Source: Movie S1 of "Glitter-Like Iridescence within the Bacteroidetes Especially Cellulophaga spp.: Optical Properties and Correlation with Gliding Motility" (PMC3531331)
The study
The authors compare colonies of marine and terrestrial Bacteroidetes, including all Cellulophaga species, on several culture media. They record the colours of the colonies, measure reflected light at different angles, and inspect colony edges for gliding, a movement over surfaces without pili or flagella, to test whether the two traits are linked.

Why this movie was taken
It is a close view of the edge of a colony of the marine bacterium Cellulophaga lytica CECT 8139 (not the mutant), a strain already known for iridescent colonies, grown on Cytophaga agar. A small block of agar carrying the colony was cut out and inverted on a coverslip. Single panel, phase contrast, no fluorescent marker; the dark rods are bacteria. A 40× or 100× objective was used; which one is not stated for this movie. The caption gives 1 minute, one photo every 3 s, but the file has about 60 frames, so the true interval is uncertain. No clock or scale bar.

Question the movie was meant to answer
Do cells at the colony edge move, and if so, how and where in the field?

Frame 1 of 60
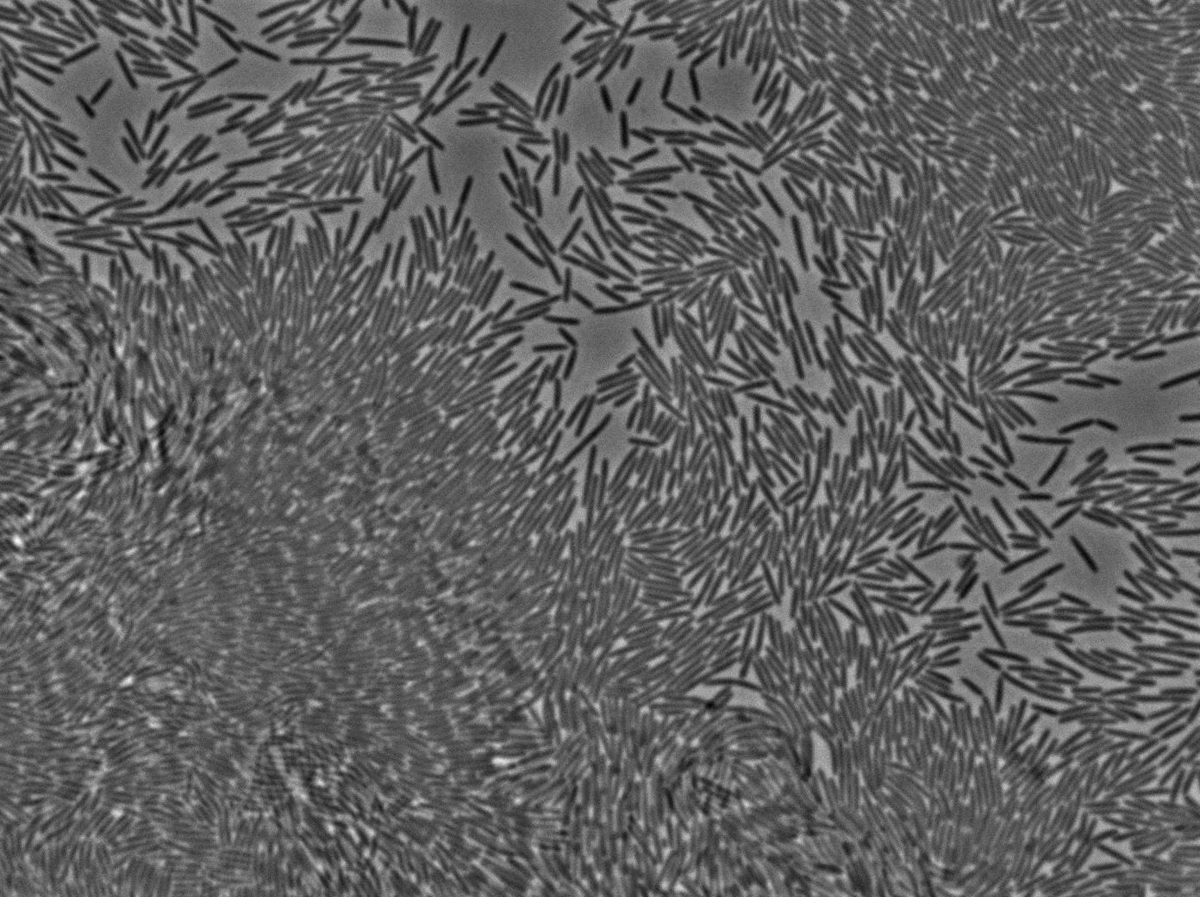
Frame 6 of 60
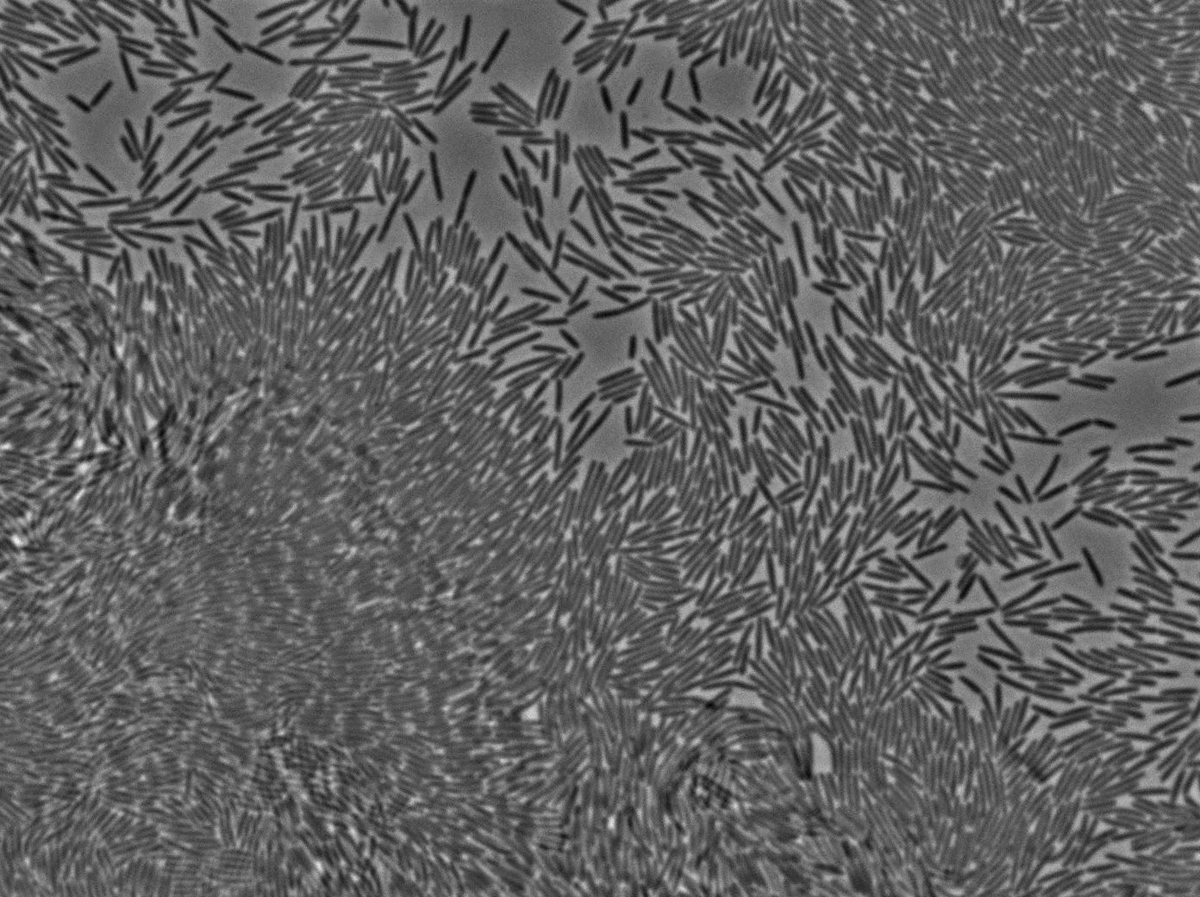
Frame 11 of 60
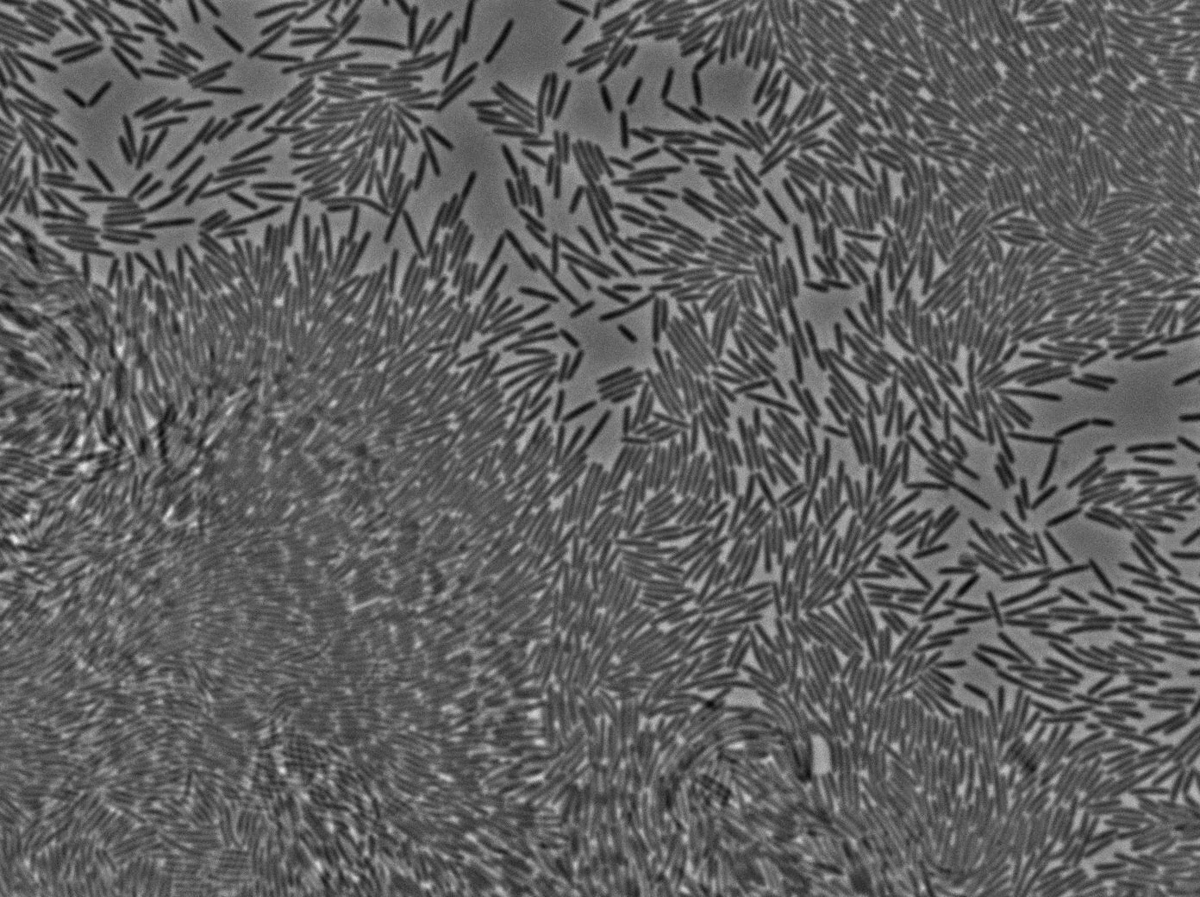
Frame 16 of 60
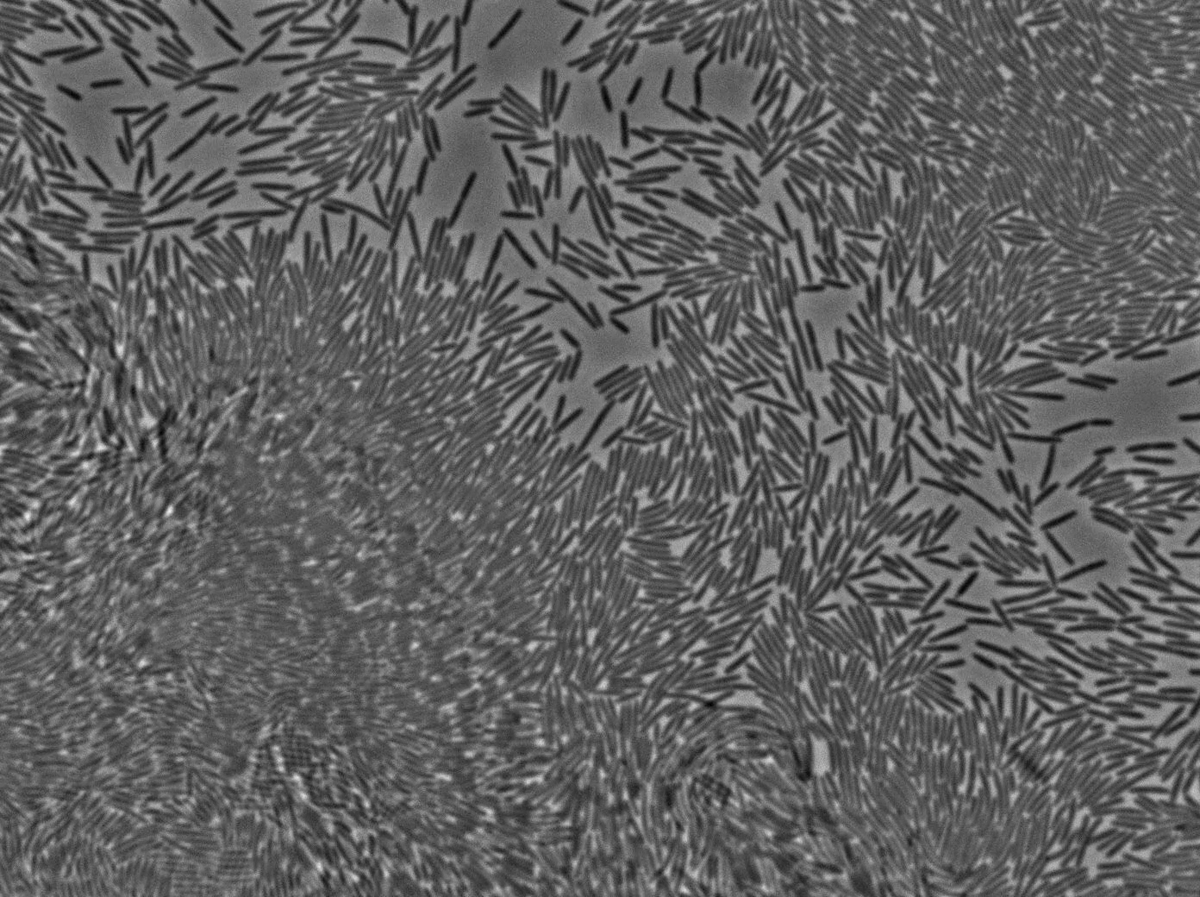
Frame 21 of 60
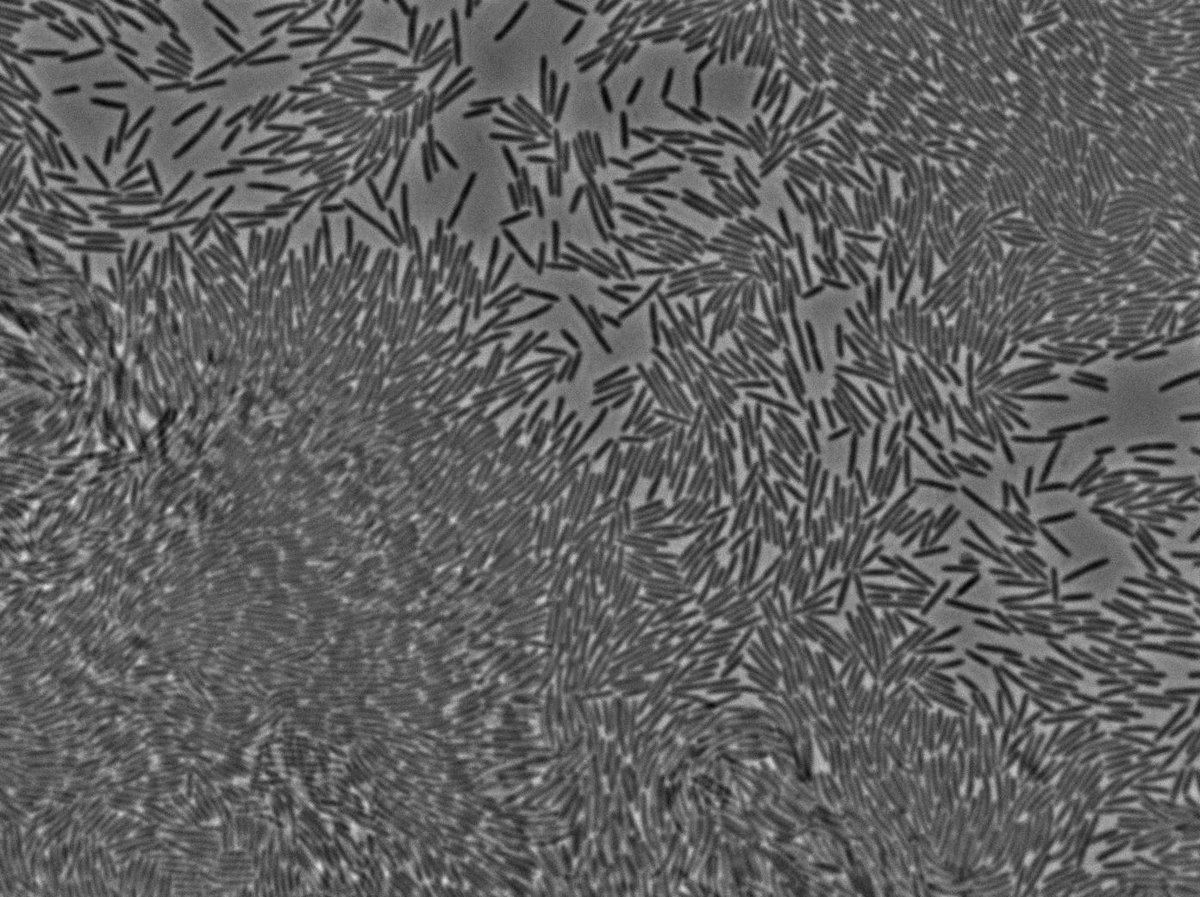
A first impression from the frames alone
A motionless belt lies within cells of a streaming monolayer, with no visible gap or packing change. Seen (partly from the tracked notes): isolated rods, touching rafts and a packed belt hold their places all movie, while the stream beyond creeps by about two cell lengths at its fastest along the rods' axes. Isolated and crowded cells are still together, so crowding or scattered dead cells explain it poorly. Inference: a property of the area, such as direct coverslip contact, drier agar, stronger adhesion or a matrix patch, switches off motion. One pocket rod pivots late, so the arrest may be grip rather than death.

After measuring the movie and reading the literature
A still patch inside a gliding bacterial sheet
In one film of a gliding Cellulophaga colony edge, a patch containing a packed group and a few lone cells stays almost still while cells a few cell widths away stream past, and the film cannot show why.

The tests that would show why these cells are still, a viability dye and imaging of contact with the coverslip, cannot be run on this film. What can be shown is that, in one film, one patch of the colony-edge monolayer stays almost still beside a flowing stream.

The frames are distinct and the image hardly drifts. After ten frames the belt and pocket still match themselves (about 0.9) while the stream does not (0.04). Stream patches travel 59-95 pixels in 57 frames, roughly two rod lengths or more; belt-core patches do not move. Actual speed is unknown, since interval and scale are uncertain.

Several results narrow the first reader's account. The edge is sharp, but a rim beyond it creeps slowly backward, and the right part of the belt no longer matches itself by the end. Rod direction changes across the edge and the core has more gaps than the stream, so 'no packing change' is not secure. The rafts are mixed: many of their points move, and at the margin some cells leave or come to rest.

Is crowding the cause? Four lone rods followed by hand kept their places, one of them turning about 13 degrees late, but a fifth swung early. An automatic count found 4 of 7 lone pocket rods still to the end against 6 of 48 elsewhere, and stricter settings leave only one to four pocket rods. This speaks against crowding alone, but on few cells and in a zone outlined by eye. Outside the zone neither order nor density predicts speed, although in the upper right denser places are slower.

Still rods outside the patch, and scattered ones in Movie S2, keep a local cluster of non-motile cells in play. The agar block was inverted on glass, so uneven coverslip contact is an equally plain possibility. I lean slightly to a local contact, adhesion or matrix condition, at about 0.4; the film does not decide.

The effect appears in 0 of 1 comparable films. The source legend reports reduced motility in central parts; Fig. 4, the only figure of this experiment, gives no motion. Still regions beside moving ones with exchange are known in Bacillus swarms, and mixed motile and non-motile gliders in Flavobacterium columnare and a Cellulophaga coculture. What remains is a measured example of a known kind, cause undecided.

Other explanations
1. Local cluster of non-motile or dead cells: for, scattered still rods exist elsewhere in S1 (6 of 48) and in S2, and mixtures are known in relatives; against, one rod turns late and marginal cells leave, which says little about the core. About 0.3. 
2. Jamming or orientation mismatch: for, core rods lie across the stream, a rim creeps back, and in the upper right density goes with lower speed (rho -0.41); against, pocket rods with free space are still, and order and density do not predict speed in the monolayer outside the zone (rho 0.01 and 0.02), nor in its packed upper right. About 0.25. 
3. Chance pausing in a short record: against, core rods are still all film. About 0.04. 
4. Drift, repeated frames or focus: excluded. About 0.01.

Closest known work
Nearest in kind: PMC9200279 (opened, passages): B. subtilis stationary aggregates beside freely swarming cells, with slow exchange, needing biofilm components. Same: still beside moving, with exchange. Differs: flagellated, dense aggregates. 
Nearest in organism: PMC5879114 (opened, passages): F. columnare gliding structures 'involved both motile and non-motile cells'; PMC12376047 (opened, passages): C. lytica PlyA3 in coculture, only non-motile cells at inner colony positions, gliding ones near the edge. Neither passage gives a sharp still/moving boundary within a monolayer. 
Source PMC3531331 (opened): same movie, reduced motility in central parts. 
PMC7963483 (opened, passages): raft jams of 1-2 s and islands of moving cells; differs from arrest for the whole film. 
PMC4730217 (opened, passages): same strain; its supplementary movies were not viewed. PMC8481357, PMC7918930, PMC11773418, PMC11754464 (opened, passages): no matching patch in what was read. 
Left as new: only the measured example, a sharp edge and slow counter-creeping rim in one C. lytica film.

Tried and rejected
Threshold segmentation found 46 objects and its neighbour statistics were discarded. The crowding comparison by skeleton points (sparsest fifth: 76% of 37 zone points still, 2.3% of 1163 elsewhere) was demoted, because 37 points come from only a handful of rods and the zone was chosen by eye; it also shows no clean trend at higher density (25-43% still in the zone). It was replaced by the lone-rod count, which is weaker: 4 of 7 against 6 of 48 to the end. That detector counts the turning rod as moved. Lone-rod clustering test: uninformative. Skeleton density misses low-contrast stream rods, so the packing comparison and density correlations are weak. Chained optical flow overstates displacement; patch tracking was used.

